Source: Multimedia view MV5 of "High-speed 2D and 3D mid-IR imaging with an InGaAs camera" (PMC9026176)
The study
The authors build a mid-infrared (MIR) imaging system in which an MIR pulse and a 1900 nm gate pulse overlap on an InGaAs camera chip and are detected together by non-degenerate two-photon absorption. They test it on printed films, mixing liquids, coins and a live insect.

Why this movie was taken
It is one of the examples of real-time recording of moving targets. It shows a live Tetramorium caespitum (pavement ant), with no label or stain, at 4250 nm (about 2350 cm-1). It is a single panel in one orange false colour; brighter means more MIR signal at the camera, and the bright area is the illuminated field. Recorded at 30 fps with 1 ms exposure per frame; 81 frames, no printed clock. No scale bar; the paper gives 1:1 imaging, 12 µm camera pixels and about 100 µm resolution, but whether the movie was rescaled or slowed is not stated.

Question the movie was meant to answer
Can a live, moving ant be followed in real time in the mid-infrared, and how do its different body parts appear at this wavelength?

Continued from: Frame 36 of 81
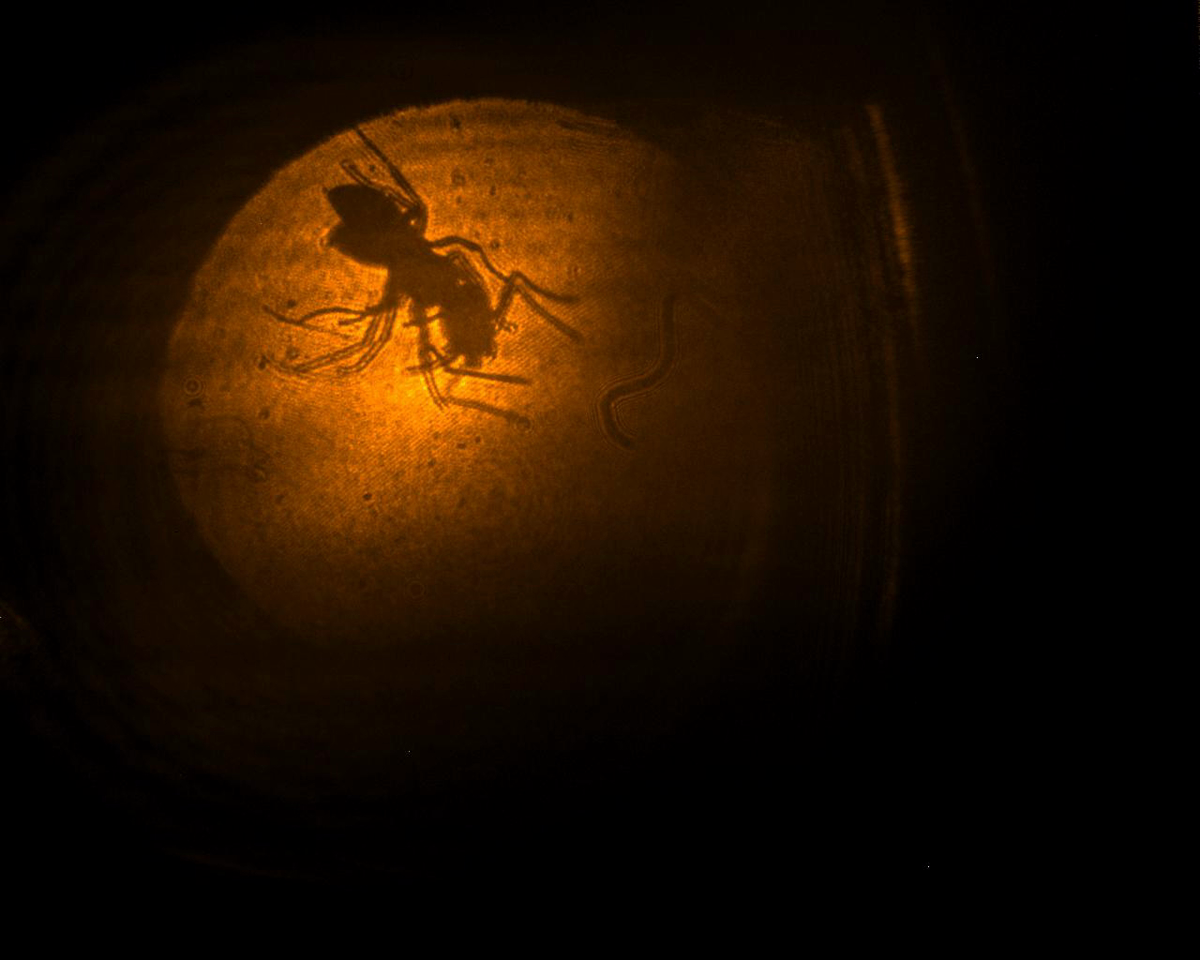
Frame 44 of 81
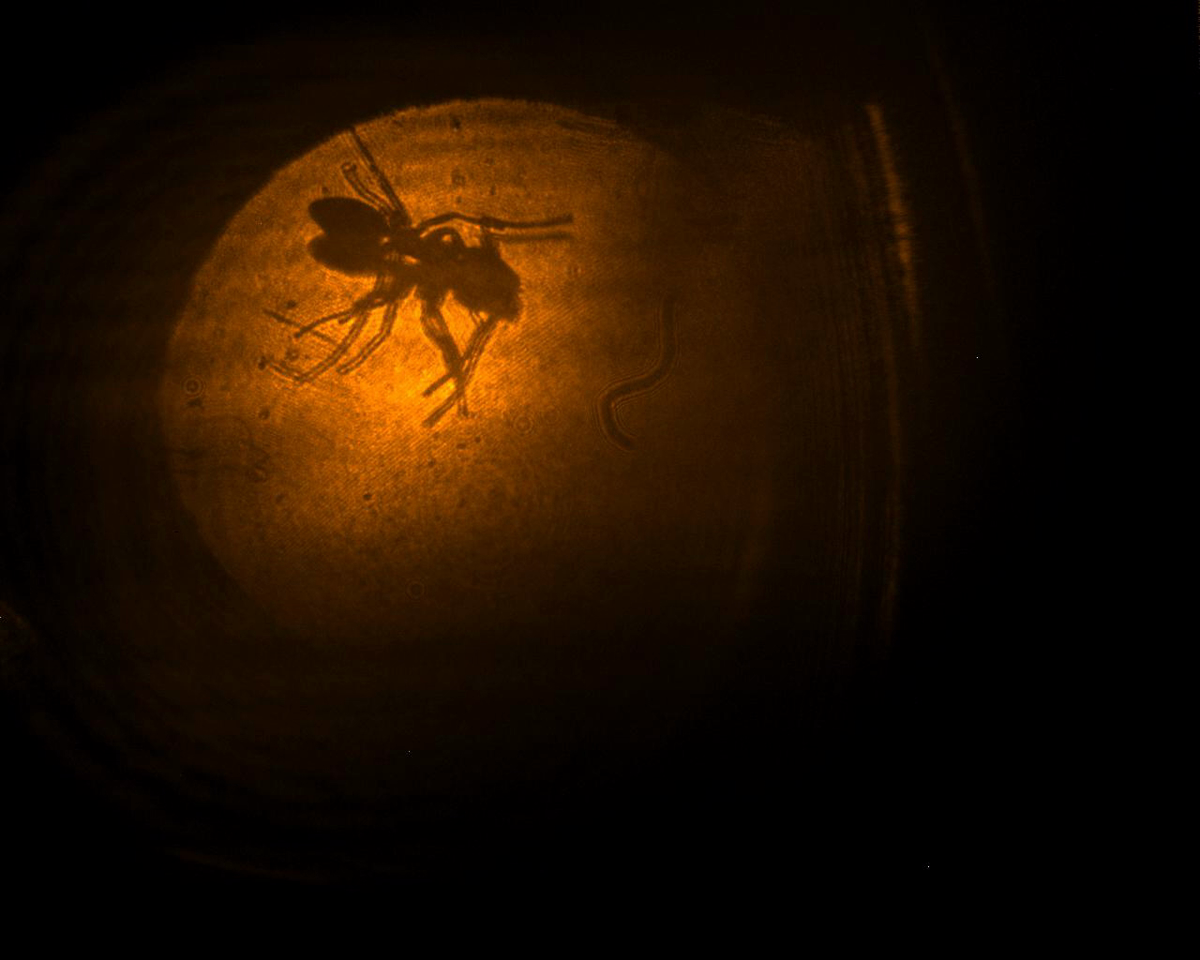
The ant starts a second cleaning stroke on the same antenna. Late in this interval the antenna on the crowded side sweeps back beneath the head, blurred in one frame and lying across the same-side foreleg in the next. By the end about half of the antenna projects beyond the contact, and the slender pair meeting the head is the antenna with its second image. This repeats the antenna-across-foreleg posture seen earlier, so the foreleg's notch and spur have probably closed on it.

Over eight frame intervals (about 0.27 s if real time) the trunk rotates by roughly 25°, with the largest share in the last interval, turning the head away from that foreleg. The hind leg thrown past the gaster barely moves, so it probably provides the pivot. The other antenna swings outward, and a middle leg on its flank lifts beside it midway and reaches forward without a clear hold.

The gaster's two similar ovals stay equally far apart in the same direction while the body turns, which confirms one gaster imaged twice rather than curled. On the crowded flank a hind leg straightens and pulls away from a faint streak on the surface.

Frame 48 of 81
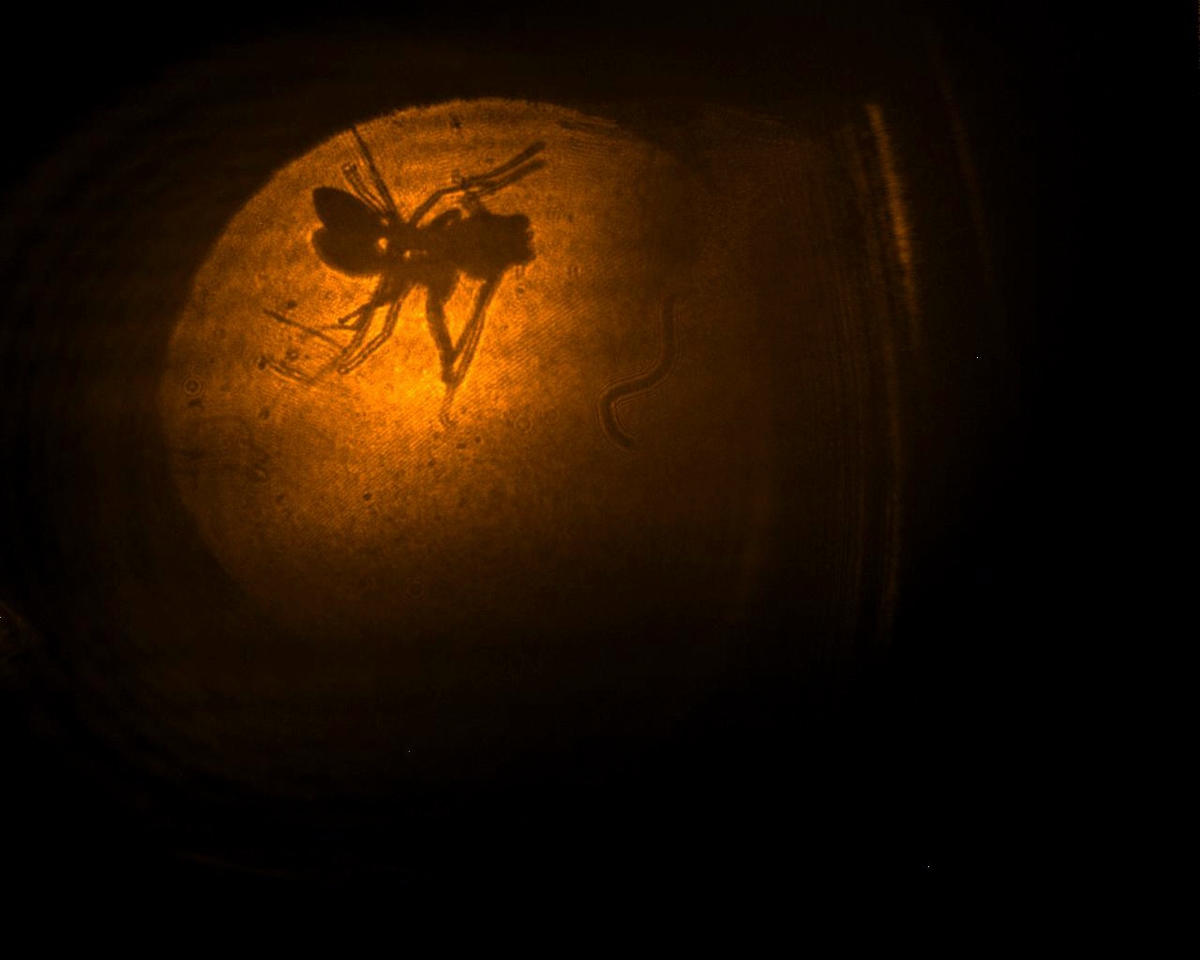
The ant pulls its antenna through the foreleg. Over four frame intervals (about 0.13 s if real time) the free end beyond the contact shrinks steadily from about half of the antenna to nothing, while the foreleg's slender foot stays nearly in place. This is the pulling stroke by which ants scrape debris from the flagellum [PMC4632583]; the spur and notch are too small to see.

Head and mesosoma rotate by roughly 30° away from the foreleg, well over half of it in the first interval, while the gaster changes direction much less. The waist is probably the hinge, worked by mesosomal muscles, and this turn again adds to the pull on the antenna. The hind leg past the gaster holds.

The other antenna swings steadily outward on the far side of the head, with leg segments close to its base. Among the crowded legs, one limb extends and then folds sharply in the last interval, perhaps a failed grip.

The head's front edge ends up notched: opened mandibles are possible, but head roll or doubling would look the same.

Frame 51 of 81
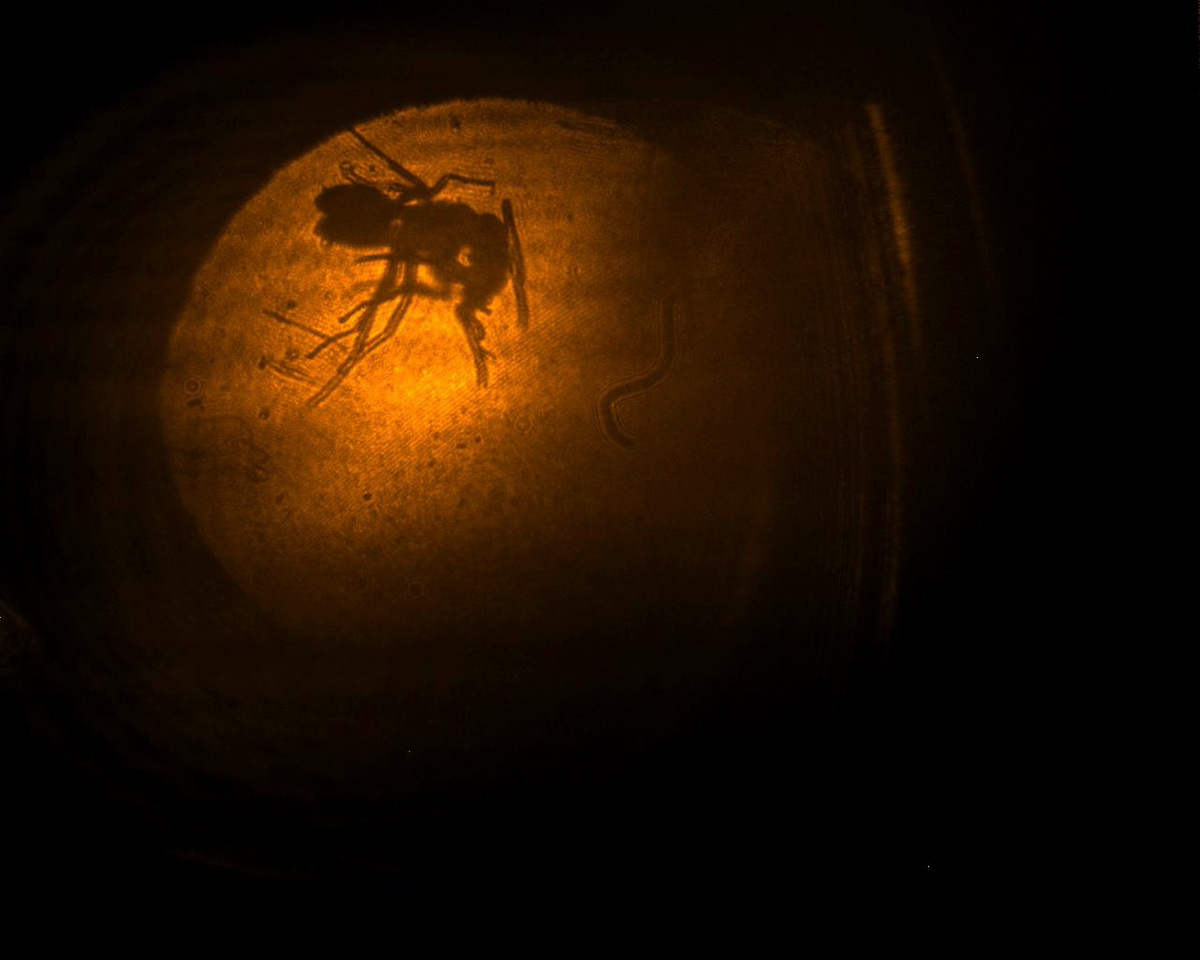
The ant releases its antenna and folds its head down toward the leg-crowded flank over three frame intervals (about 0.1 s if real time). In the first interval the cleaned antenna springs forward from the foreleg and appears elbowed ahead of the head, while the foreleg bends over a nearly fixed foot. In the next that foot leaves its position and the foreleg folds up beneath the head. A limb then hangs below the head, most likely this foreleg with its curled end, and perhaps overlapping the antenna. Bringing a foreleg to the mouth after a stroke is how ants clean the cleaner, but contact is not resolved.

The gaster and waist shift slightly the other way, so the body becomes C-shaped. Waist and neck muscles probably do the bending. The hind leg past the gaster keeps its tip in place while its base moves, so it still anchors the trunk. On the crowded flank, a folded leg stretches outward and stays extended, probably bracing the fold.

The other antenna, seen twice, sweeps down across the face with the head. The shorter kneed leg it leaves behind is a middle leg, which now stays in place.

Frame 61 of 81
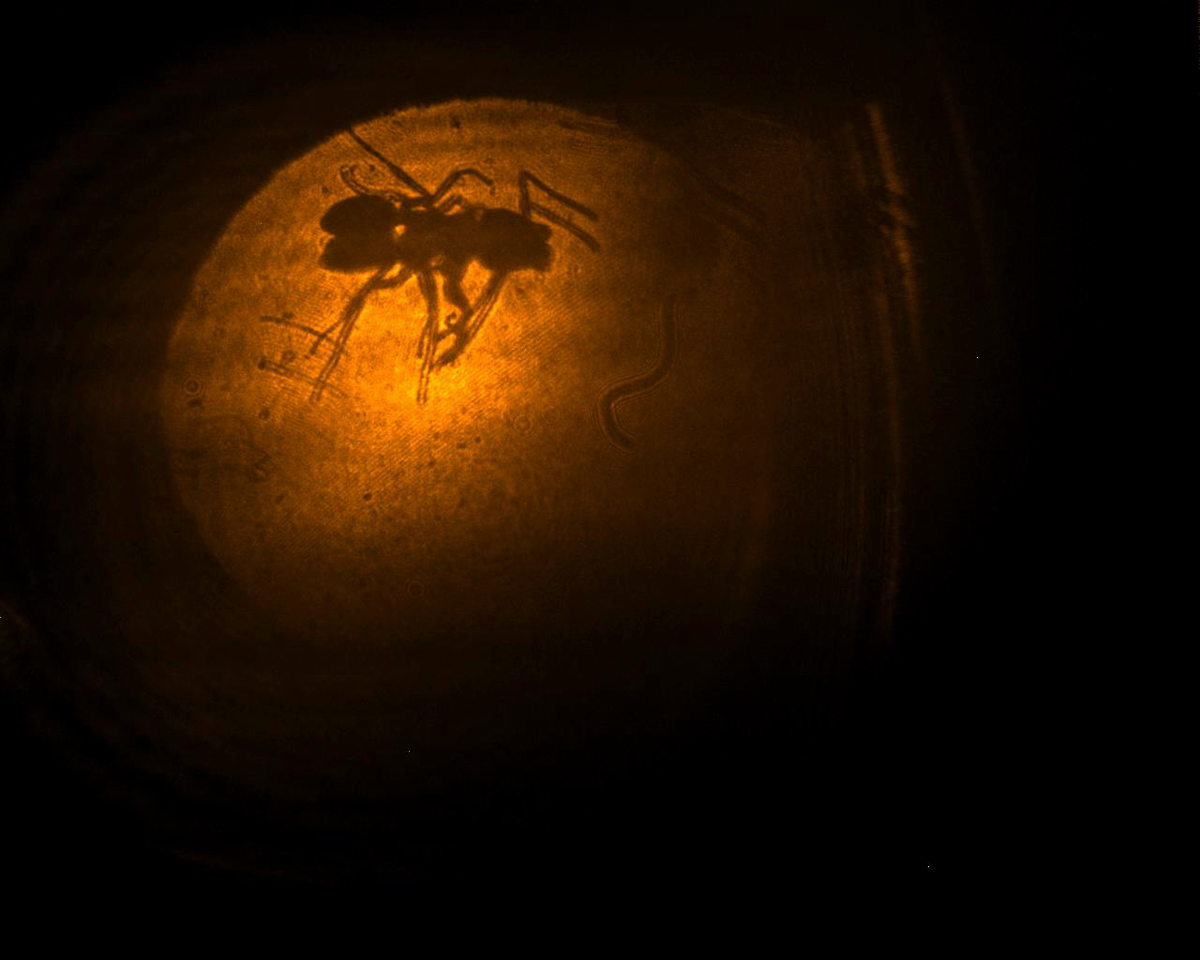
The ant begins a third cleaning stroke on the same antenna. The head folds a little further over the first three frame intervals, and the antenna on the crowded side is held straight back toward the legs. A limb under the mesosoma then lifts forward and meets it: the foreleg with a curled, hook-like foot. From there the head swings forward by roughly 70-80° until head, mesosoma and gaster nearly align (about 0.33 s in all if real time), and the part of the antenna beyond the contact becomes shorter from frame to frame. The forward swing therefore probably does the pulling, driven by neck and waist muscles. The hind leg past the gaster and a rear foot on the crowded flank stay planted, and the middle leg of that flank steps to a new place.

The other antenna swings forward with the head, its two images merging and parting as it rises and dips.

The gaster's two images close almost into one during the fold and separate again as the body straightens. Planted feet show the widest parting, so the gaster was probably lifted from the surface and lowered again.

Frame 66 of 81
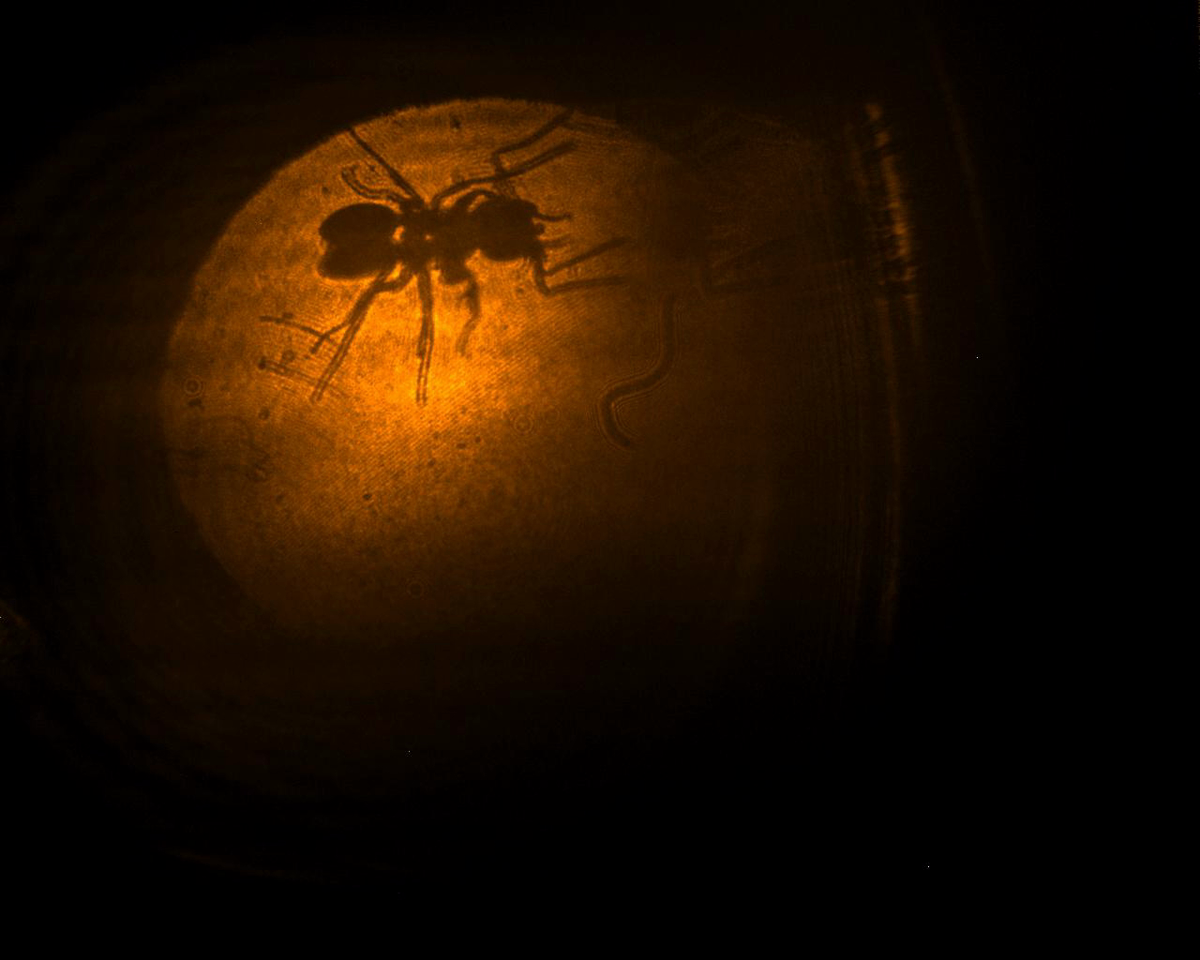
The ant finishes the antennal cleaning stroke. The antenna stays engaged with the foreleg beneath the mesosoma for three frame intervals, while the last of its free end is drawn up to the contact. In the fourth (about 0.03 s if real time), it springs free and swings forward, elbowed, while the foreleg stands straight; one interval later that leg is folding back. Shortening during contact followed by sudden release fits an antenna drawn through the foreleg's cleaning notch. In ants, this keeps the antennal sensilla clear of debris.

The opposite antenna turns steadily outward. The leg that unfolds forward beneath it joins the body near the waist, so it is a middle leg leaving its foothold, perhaps to step. A slender curved tip also projects from beneath the front of the head. It and its copy have the same shape, not mirror-image shapes, and are displaced like other doubled parts, so it is more likely one limb tip, perhaps the far foreleg drawn past the mouthparts, than a pair of open mandibles.

The middle foot on the crowded flank and both hind feet stay planted and the gaster scarcely shifts, so the ant is braced while the head and forelegs work.

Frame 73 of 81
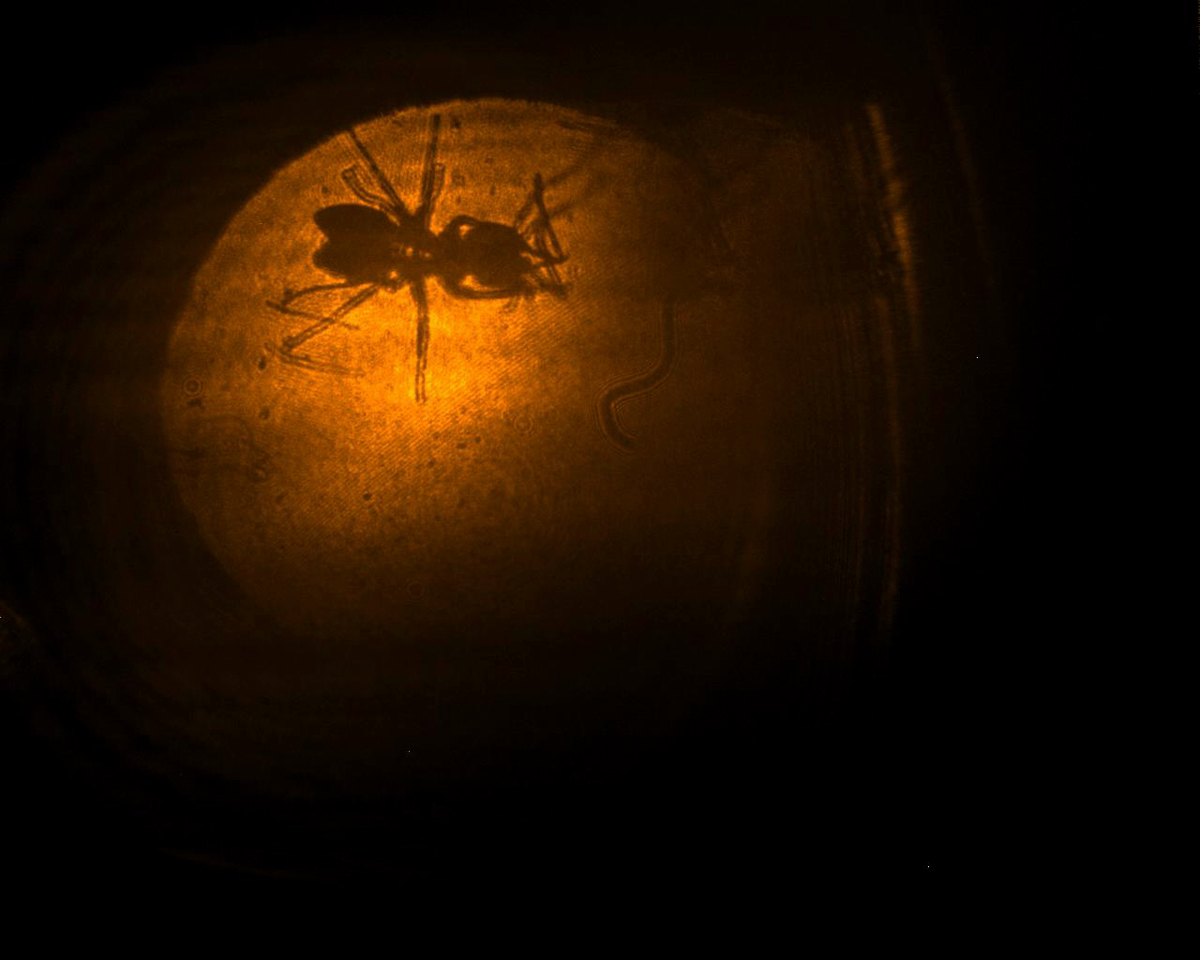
The ant continues to groom, now bringing both forelegs to its mouthparts. The foreleg that held the antenna advances and straightens beside the head, and its partner closes in along the other side. By the end both curve round the head and meet near its front. Ants draw the foreleg cleaning device through the mouthparts after wiping an antenna [PMC4632583], which fits the strokes just seen, although mouth contact is not resolved.

One antenna first extends ahead, then folds at its elbow across the face. The other swings outward and back before leaving that position. Scape muscles are probably clearing the antennae from the forelegs or bringing them in for cleaning.

The head and mesosoma stay nearly aligned over the fixed middle foot of the crowded flank and the opposite hind leg, while the other hind leg refolds. The far middle leg, which had been lifted, comes down straight out from beside the waist within one interval and holds, so the ant completes a step to a wider stance as both forelegs leave the surface.

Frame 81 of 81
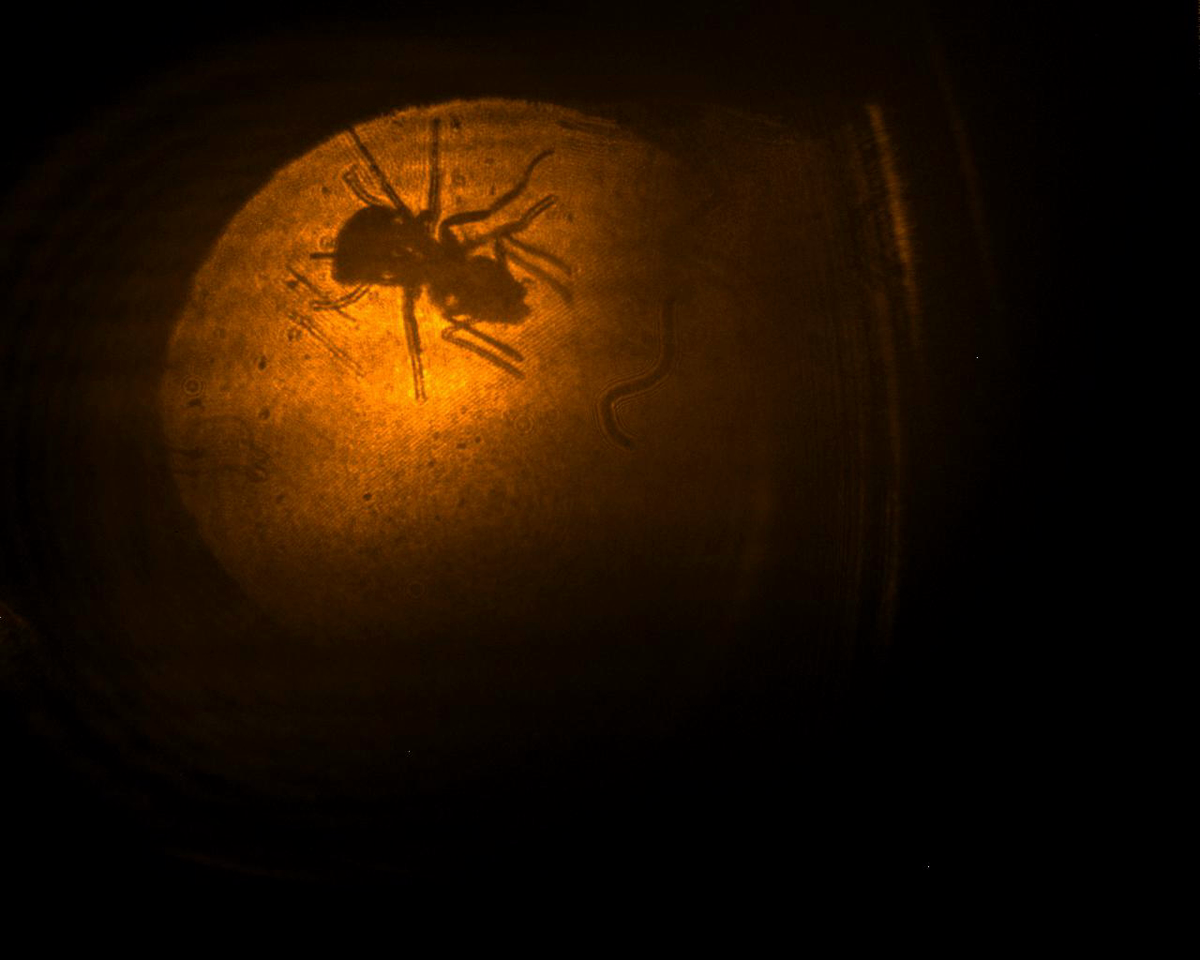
The ant takes its forelegs from its mouthparts and turns again. Over the first three frame intervals its forelegs and antennae open away from the face. One foreleg then reaches ahead in a loose curve, without a clear hold. On the other side an elbowed appendage with a double, probably the antenna, swings outward. The head and mesosoma stay nearly aligned with the gaster, then swing by roughly 30° toward this side, mostly in the last interval (about 0.03 s if real time). Both middle feet and one hind foot hold, so leg muscles probably pull the trunk around them while waist muscles bend it.

The gaster's two images close into one broad, shorter mass, part briefly, then close again, as expected if it is lifted from the surface, lowered and lifted. A short, straight process comes and goes behind it. It lies above the visible end of the hind leg at the spacing of a planted foot from its second image, so it is the other image of that foot and not an extruded sting.

The movie follows these fast actions, with dark trunk tissue and paler limbs. However, thickness, overlap and scattering prevent a chemical reading from one wavelength.

